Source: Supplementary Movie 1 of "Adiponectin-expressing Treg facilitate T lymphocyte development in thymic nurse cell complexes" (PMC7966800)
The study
The authors ask which thymus cells express the hormone adiponectin and what it does in thymic nurse cell (TNC) complexes, in which large epithelial cells enclose thymocytes in cage-like membrane folds. They use reporter and adiponectin-knockout mice, cell transfer, flow cytometry and imaging.

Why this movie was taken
It shows living samples enriched for TNC complexes from the thymus of Adn-Cre/ROSA-mT/mG mice with adiponectin intact; a companion movie uses mice lacking it. Red is membrane tdTomato (mT), carried by cells without Cre recombination. Green is EGFP (mG), which permanently replaces red where the adiponectin promoter has driven Cre; green and red overlap looks yellow. Blue is DAPI, a DNA dye added to the medium before imaging and used by the authors to mark apoptotic cells. Single panel, 3D spinning-disc confocal rendering with an axis marker at lower left; cultured at 37 °C, imaged every 15 min. No clock or readable scale is visible in the two frames supplied; whether each movie frame is one time point is not stated.

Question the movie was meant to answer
Where are the EGFP-positive cells, and how do the complex, the surrounding cells and the DAPI signal behave over time?

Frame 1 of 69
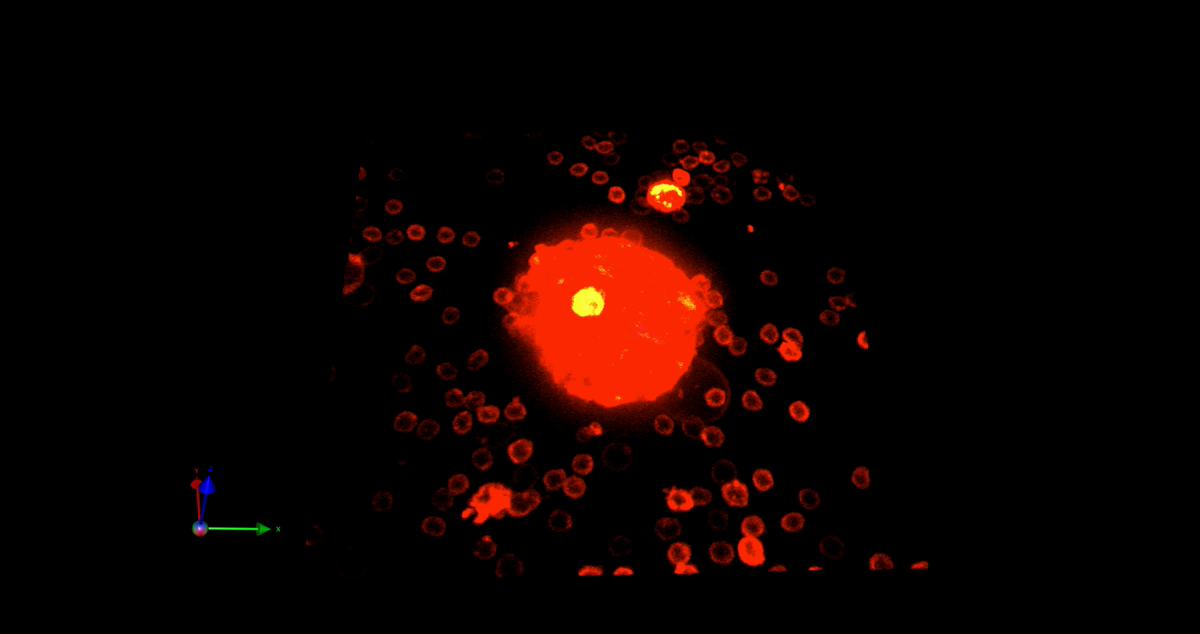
A thymic nurse cell complex sits intact among free thymocytes, with EGFP marking a few cells whose history includes adiponectin-promoter activity. In the thymic cortex, nurse epithelial cells wrap immature thymocytes in membrane folds. Other work links this niche to thymocyte selection and survival, and many thymocytes die during selection.

Here the complex is roughly ten thymocytes wide, and strong membrane tdTomato hides its internal folds. The complex as a whole therefore appears largely unrecombined, though its epithelium cannot be told from any thymocytes packed within it; the surrounding thymocytes, with thin tdTomato-lined rings, also look unrecombined. Several thymocytes press against its margin, but contact alone does not show entry or exit. On one flank, a thin membrane bulges out around what looks like a thymocyte, perhaps an epithelial fold or a bleb, though the projection could also simply overlay them.

One compact, rounded EGFP-positive cell, about one and a half thymocytes wide, lies within the complex's outline; whether it is enclosed or on the surface is unresolved. Smaller EGFP patches could be parts of other labelled cells or fragments, and another EGFP-positive cell or cluster lies outside. Because recombination is permanent, EGFP does not prove current adiponectin production.

DAPI signal is almost absent, so there is little sign yet of membrane-compromised, dying cells. The movie will test whether the complex holds together, where EGFP-positive cells go, and where death appears.

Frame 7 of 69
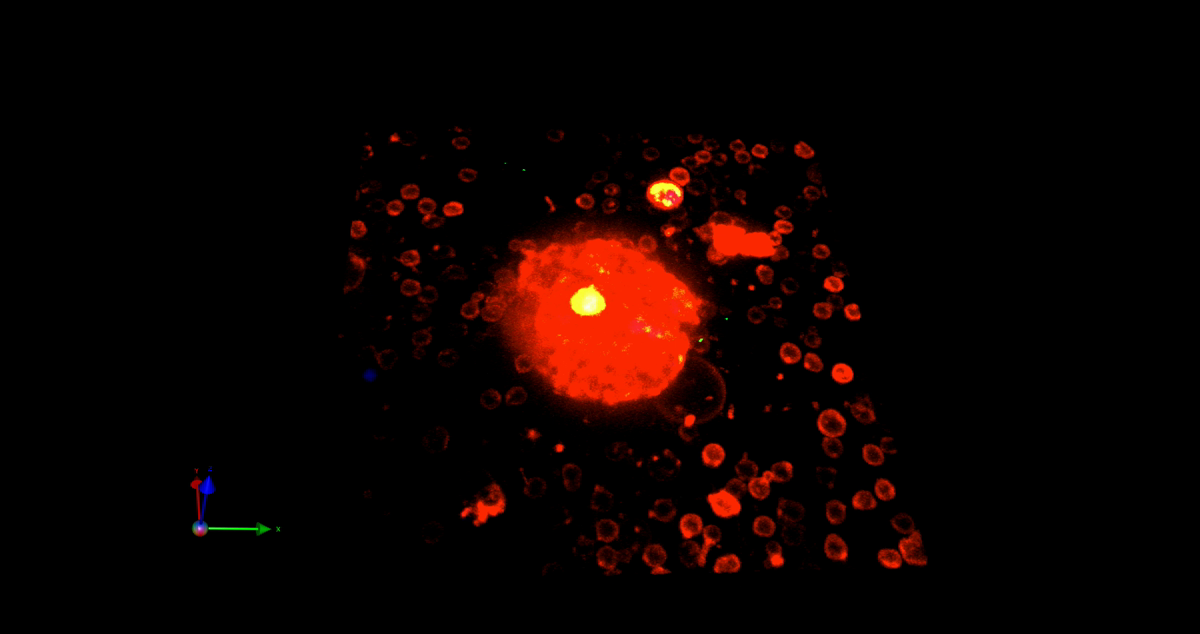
The complex holds together, while both EGFP-positive cells take up DAPI within the first few frames, ahead of nearly all their neighbours. In the one within the outline, a compact, thymocyte-sized body brightens from frame 2, far above the weak DAPI-channel signal its EGFP gave at the start. The outer one gains weaker DAPI inside its EGFP crescent. Both have probably lost membrane integrity, although a dying cell directly above or below would look the same. Only a few faint DAPI patches appear elsewhere in the complex, and one spot lies apart.

The complex's dense tdTomato is now mottled and its margin more ragged; membrane rearrangement or loss of surface cells could explain this, as could bleaching. The thin-walled bulge enlarged early and then persisted, with its interior empty at times. It therefore looks more like a membrane bleb than a fold holding a thymocyte; the thymocyte there probably only overlay it.

The large EGFP-positive cell keeps its place while free thymocytes shift around it, by crawling or drift. Tiny EGFP specks and tdTomato fragments now lie outside, possibly shed membrane. A tdTomato-bright cluster carrying thymocytes has moved nearer the complex, probably passively, without joining it.

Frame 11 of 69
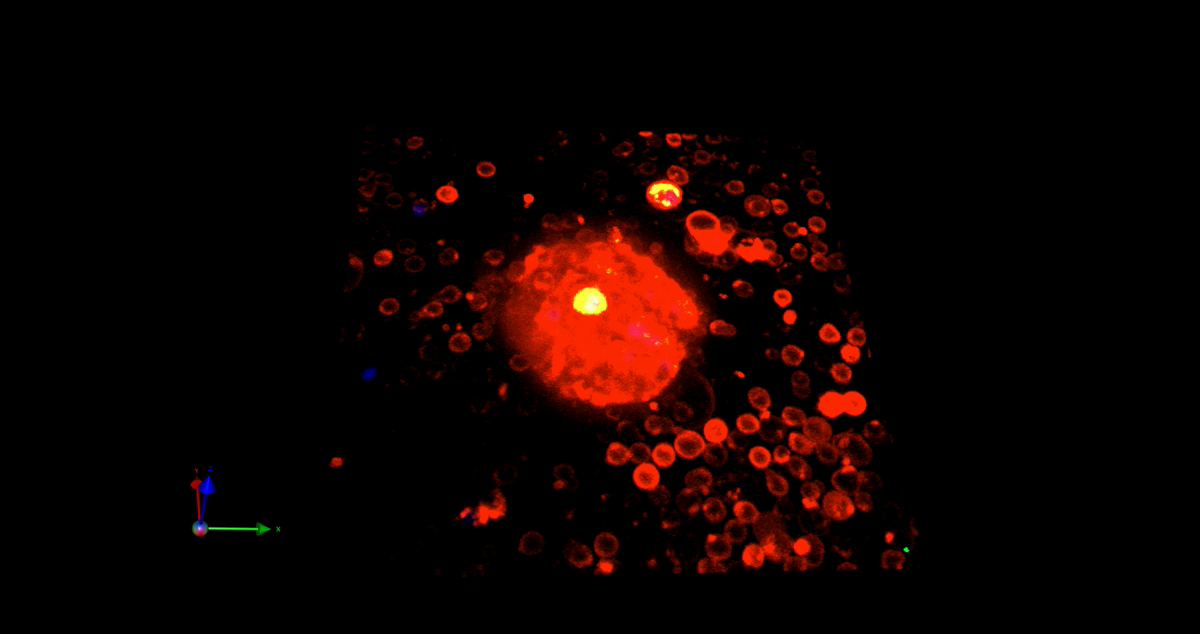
The complex stays anchored while free thymocytes crowd toward one flank and death signals spread slightly. Neighbouring thymocytes shift together before packing near the bulge, so flow or settling probably carries them, although some also crawl or reshuffle. Directed recruitment would more likely show cells converging from several sides, and none visibly enters the complex.

The bulge's wall shrinks slightly and fades, as a deflating bleb would, though bleaching or a focus change could contribute. A thymocyte-sized ring now overlaps it, probably above or below.

The tdTomato-bright cluster first swells into a hollow balloon at one end, then separates into two pieces, suggesting a stressed or dying cell blebbing and fragmenting.

DAPI persists at its earlier site in the complex and appears at a few more, about eight in all, and at the edge of a debris clump, consistent with scattered membrane failure rather than wholesale collapse. The large EGFP-positive cell keeps its place and shape, and the compact DAPI body within it is about as bright as it has been, the brightest in the field. Its EGFP persists, so marker retention alone does not show that the cell is alive.

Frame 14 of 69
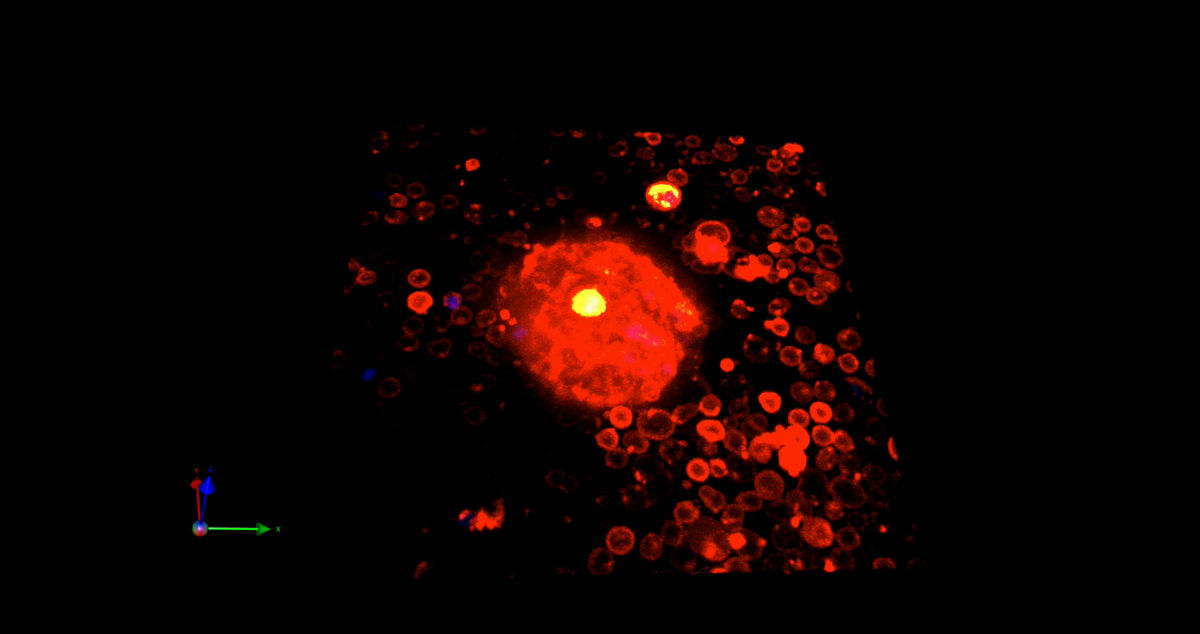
The complex holds its outline while free cells keep gathering on the bulge side and a stressed cell outside shows a further sign of death. A tdTomato-bright pair first moves quickly toward the crowd, then slows, turns and joins other bright cells in a clump. Cells nearest the complex barely move, so they have probably adhered or jammed. On the opposite side, what appears to be one DAPI-marked cell travels several cell widths toward the complex. A membrane-compromised cell is unlikely to crawl, which strengthens the case for passive drift.

The ballooned cell now carries DAPI in its dense part, supporting the idea that it is dying. One DAPI patch in the complex shifts steadily to the margin; a dying cell may be leaving, or sliding above or below it. The other patches persist.

The bulge's wall is almost gone, consistent with continued deflation, though overlying thymocytes and bleaching make this uncertain. The large EGFP-positive cell stays in place with its compact DAPI body still bright, so it is probably already membrane-compromised, unless a dead cell overlies it.

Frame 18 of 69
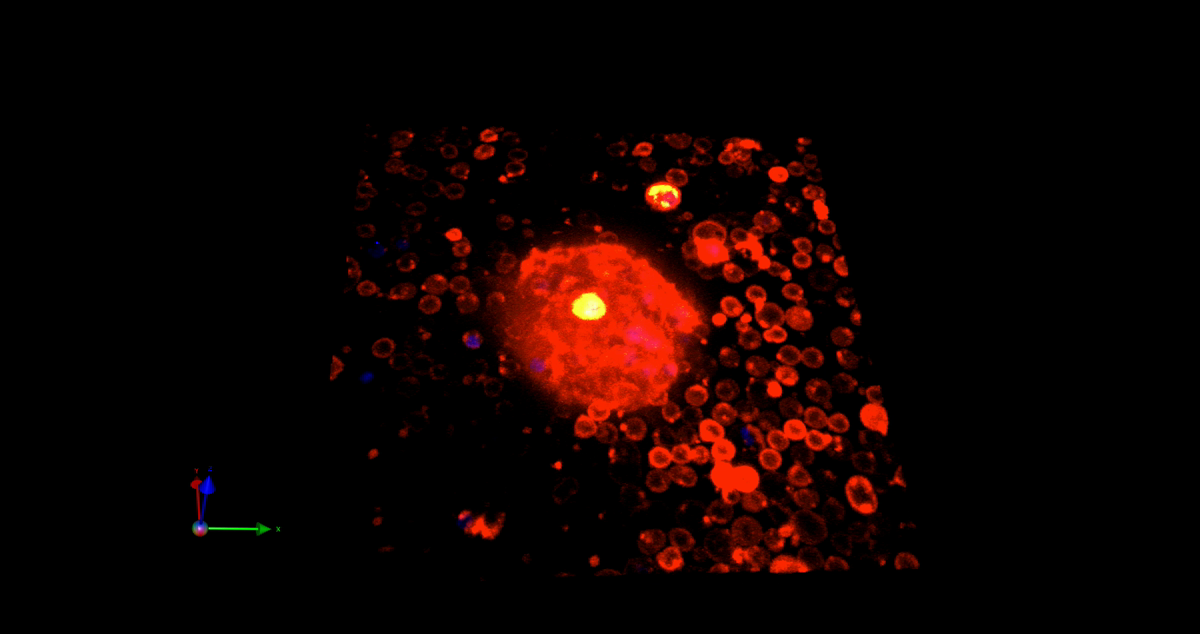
The free cells are now being carried past the complex more than they are gathering at it. In the crowded region, thymocytes and a tdTomato-bright pair shift together in one direction over successive frames, and a DAPI-marked cell travels farther still. A membrane-compromised cell keeping up with its neighbours argues again for flow or settling over crawling. The pair pivots about a quarter turn, probably as uneven contacts turn it. Cells near the complex slide along its margin, so the earlier idea that they had adhered or jammed held only briefly for some.

The complex stays anchored, and its central DAPI patches persist. A marginal DAPI patch moves farther inside the outline, roughly parallel to a free DAPI-marked cell, so it may be a dead cell drifting above or below the complex. The large EGFP-positive cell stays put with its DAPI body persisting inside the EGFP outline, while small EGFP specks near the margin fade. Outside, the ballooned cell keeps its DAPI, and the clump beside it loosens into smaller pieces, perhaps fragmenting.

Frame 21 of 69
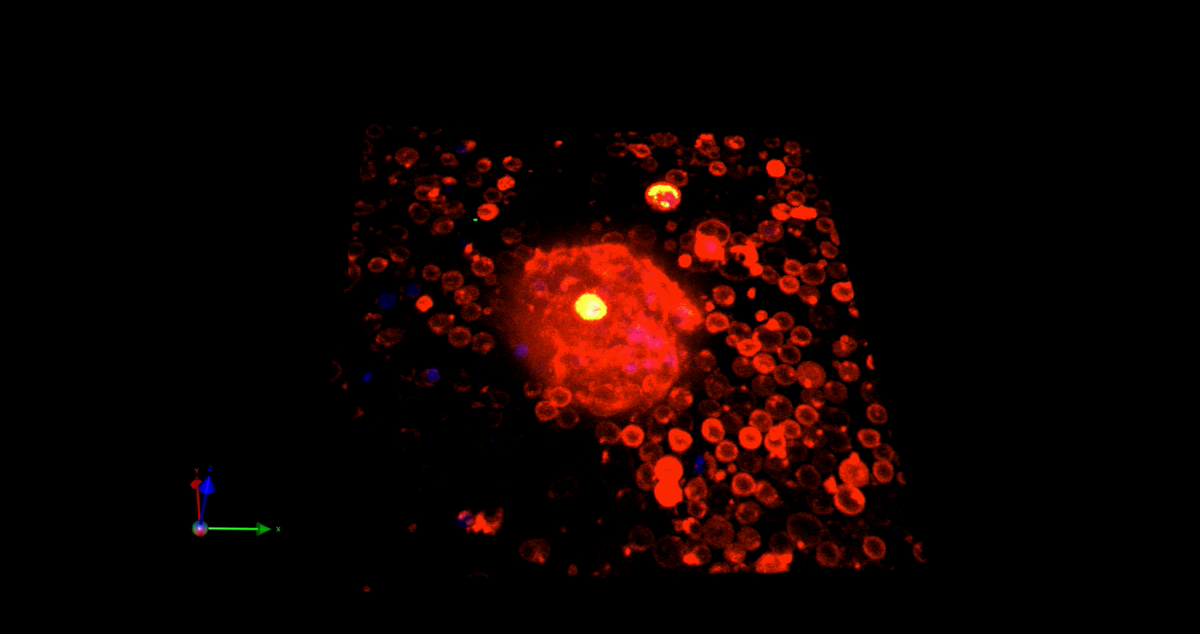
Drift past an anchored complex still dominates, while DAPI begins to spread to parts of the complex that had lacked it. On both sides, thymocytes and DAPI-marked cells slide the same general way, and the tdTomato-bright pair travels with them, rocking between orientations as a passively tumbling doublet would. The complex, both EGFP-positive cells, the ballooned cell and a debris clump stay put, so these are probably attached to the substrate or too heavy to be carried. A pointed tdTomato-bright cell catches up with a slower large one, possibly because the latter is partly stuck.

Inside the complex's outline, distinguishable DAPI spots roughly double, from about a dozen to more than two dozen, and faint new ones now lie well away from the first site. This is consistent with scattered loss of membrane integrity, though depth overlap prevents assigning them to thymocytes or epithelium. The marginal DAPI patch slips back to the edge while the free DAPI-marked cell moves away, weakening the idea that they drift together. The large EGFP-positive cell still holds its DAPI body, and a tiny EGFP speck is again visible at the margin, so the earlier fading was not complete loss.

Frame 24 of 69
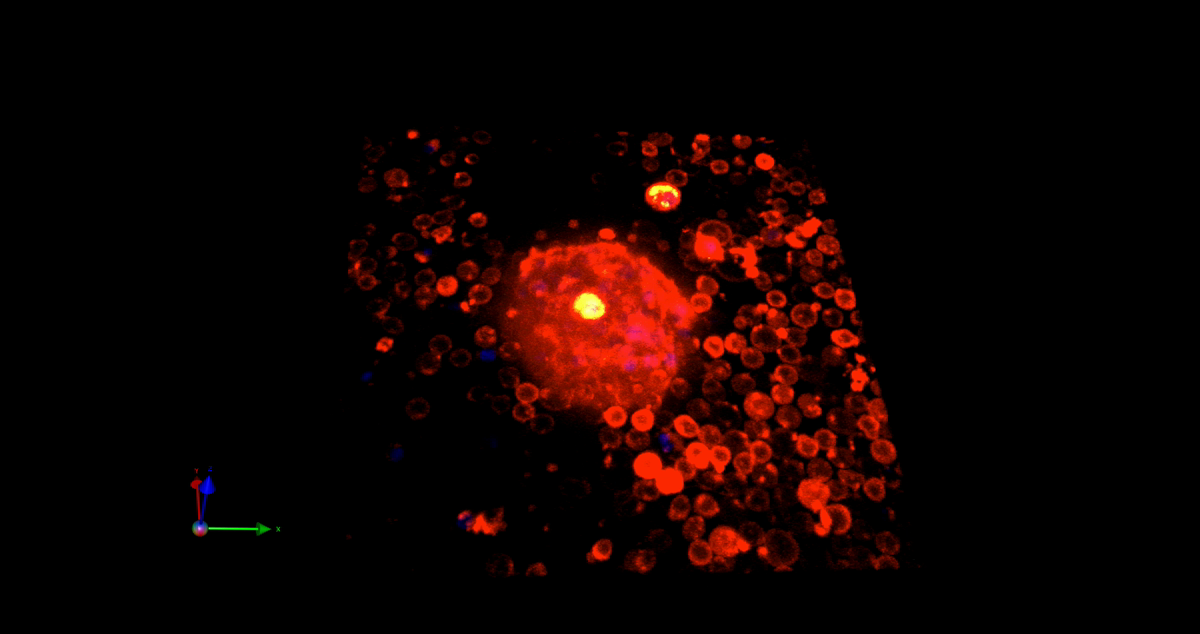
The free cells keep drifting past an anchored complex, and that drift now carries away one DAPI-marked object that had sat at its margin. This object holds at the edge, then moves outside in the same general direction as nearby thymocytes. It was therefore probably a dead cell lying against or across the complex, although release from an outer fold remains possible. Its departure weakens its earlier reading as death within the complex; the other DAPI spots scattered across the outline persist with little change in number.

Elsewhere, thymocytes advance about two cell widths while the tdTomato-bright pair mainly pivots and lags, as if one contact partly snags it. A small tdTomato-bright body slides along the complex's opposite margin, so drift passes both sides without visible entry.

Both established EGFP-positive cells stay put. The DAPI body in the one within the outline begins to dim while its EGFP stays strong, possibly as chromatin degrades or shifts in depth. A compact EGFP body with almost no tdTomato appears only briefly far outside, perhaps floating debris or a fragment, too fleeting to count as a resident cell.

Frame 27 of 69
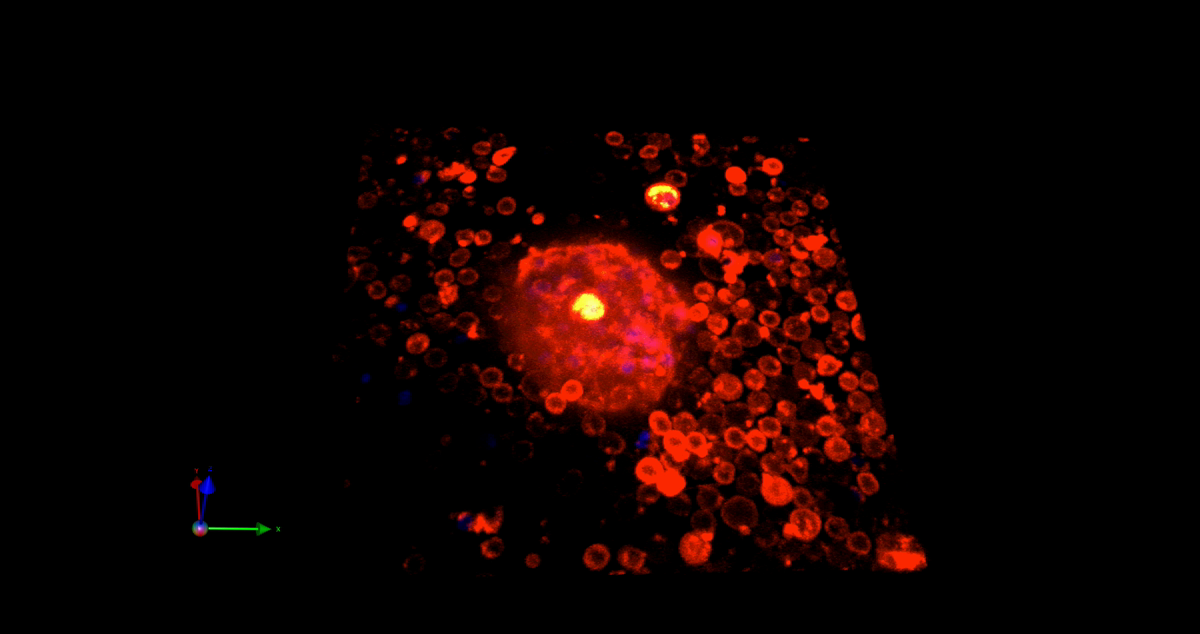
Loose cells keep sliding past the anchored complex, while faint DAPI spots appear across most of its outline. Separable spots rise from about 27 to 36, and a flank that was nearly free of DAPI earlier now carries several. Each is about the size of a thymocyte nucleus, so many individual cells are probably becoming permeable rather than one large epithelial cell, though their type is unproven.

A thymocyte doublet crosses the complex's lower margin over successive frames, turning as it goes but keeping its sharp membrane rings. It is therefore probably passing above or below the complex, rather than entering a nurse-cell fold. On the far side, a DAPI-marked object, probably the one that recently left the margin, travels several cell widths farther out, as a loose dead cell would. In the crowded flank, thymocytes advance much less, and the tdTomato-bright pair stops while neighbours close in on it, so crowding or adhesion probably slows them. One large cell there tapers toward the direction of travel, possibly from active polarization, though a dragged contact could also shape it.

Both established EGFP-positive cells persist in place. The DAPI body in the one within the outline is still visible but dimmer.

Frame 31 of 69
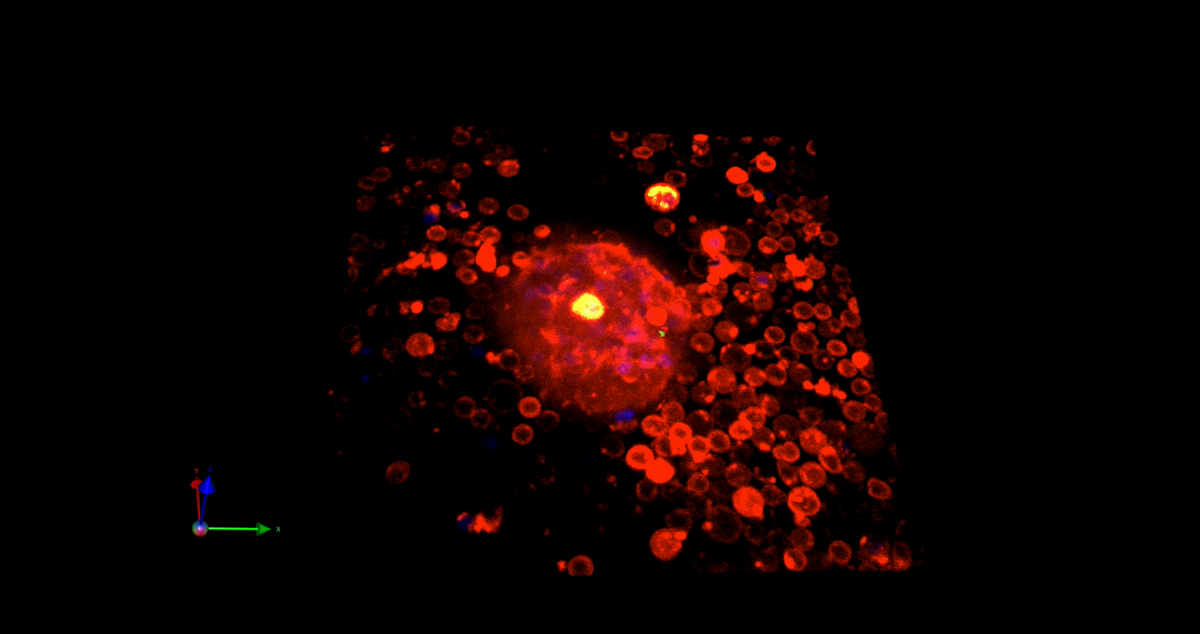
The complex stays anchored while drift carries loose cells past and tumbles some of them, and DAPI spots keep multiplying within it. Separable spots rise from about 36 to 47 across the outline, so membrane failure is spreading among many small cells there.

The thymocyte doublet clears the complex's margin with both rings intact, then its members separate, supporting passage above or below it. A large tapered cell in the crowd shifts about one thymocyte width as its point swings from the leading to the trailing side. That favours a rolling cell with a bleb or attached body and weakens the earlier suggestion of active polarization.

Drift is not uniform: on the sparser flank, tdTomato-bright cells travel several cell widths, while the bright pair hardly advances. A DAPI-marked body drifts to the complex's margin, so this new contact is probably a dead cell arriving from outside. A tdTomato-bright round cell also overlaps the margin, without evidence of engulfment.

A tiny EGFP speck moves from the margin to just inside the outline and lingers, probably a fragment or shed membrane. The large EGFP-positive cell remains in place, its DAPI body dimmer than before.

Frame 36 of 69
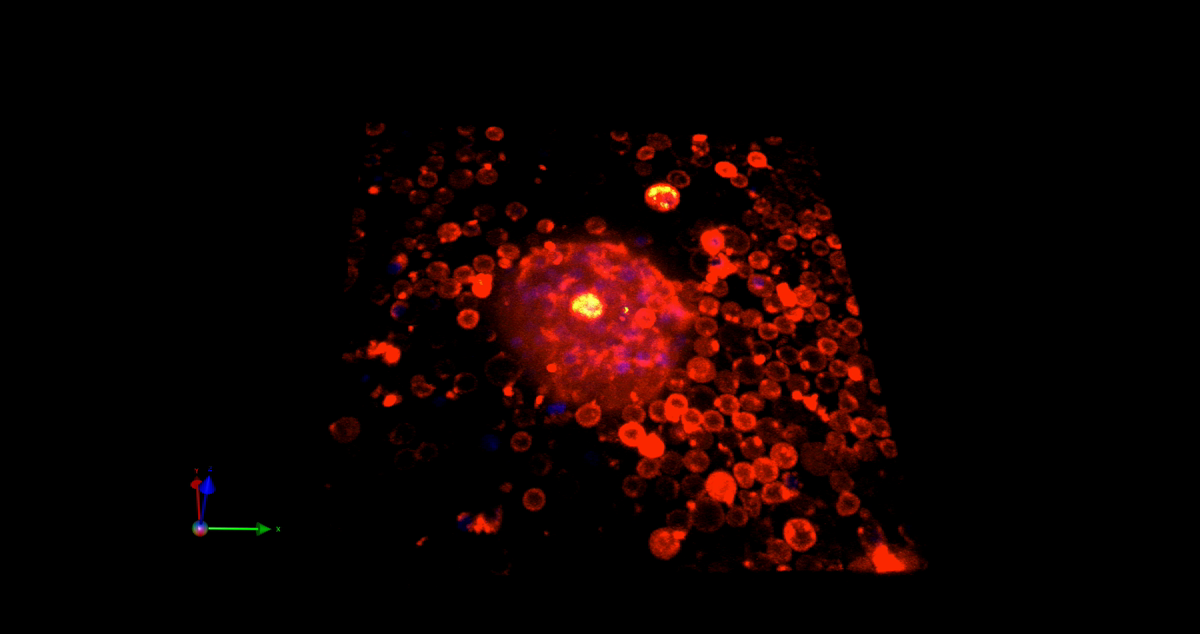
DAPI strengthens across the whole complex while the drift keeps sorting loose objects from attached ones. The average DAPI signal in the complex rises by about 40 percent, as spots brighten and a few more appear. Many keep their positions from earlier, so they are probably held in the complex rather than drifting over it.

The newest contacts prove mostly transient. The DAPI-marked body that had reached its margin slides steadily along the edge for about three thymocyte widths, so nurse cells have not captured it. The tdTomato-bright round cell shifts only slightly inward and keeps its outline; adhesion is possible, but its depth, and therefore entry, remains unresolved.

Drift is fastest on the sparser flank, where one large cell travels several cell widths. In the crowd, the bright pair moves about one cell width. A large ring-shaped cell and a DAPI-marked body instead veer away from the complex late in the interval; because the dead cell does so too, local flow or jostling is likelier than crawling.

Both EGFP-positive cells stay put, their signal somewhat patchier, possibly through bleaching. In the large one, the DAPI body has faded until it barely exceeds the surrounding spots. The EGFP speck shifts deeper within the outline, then lingers.

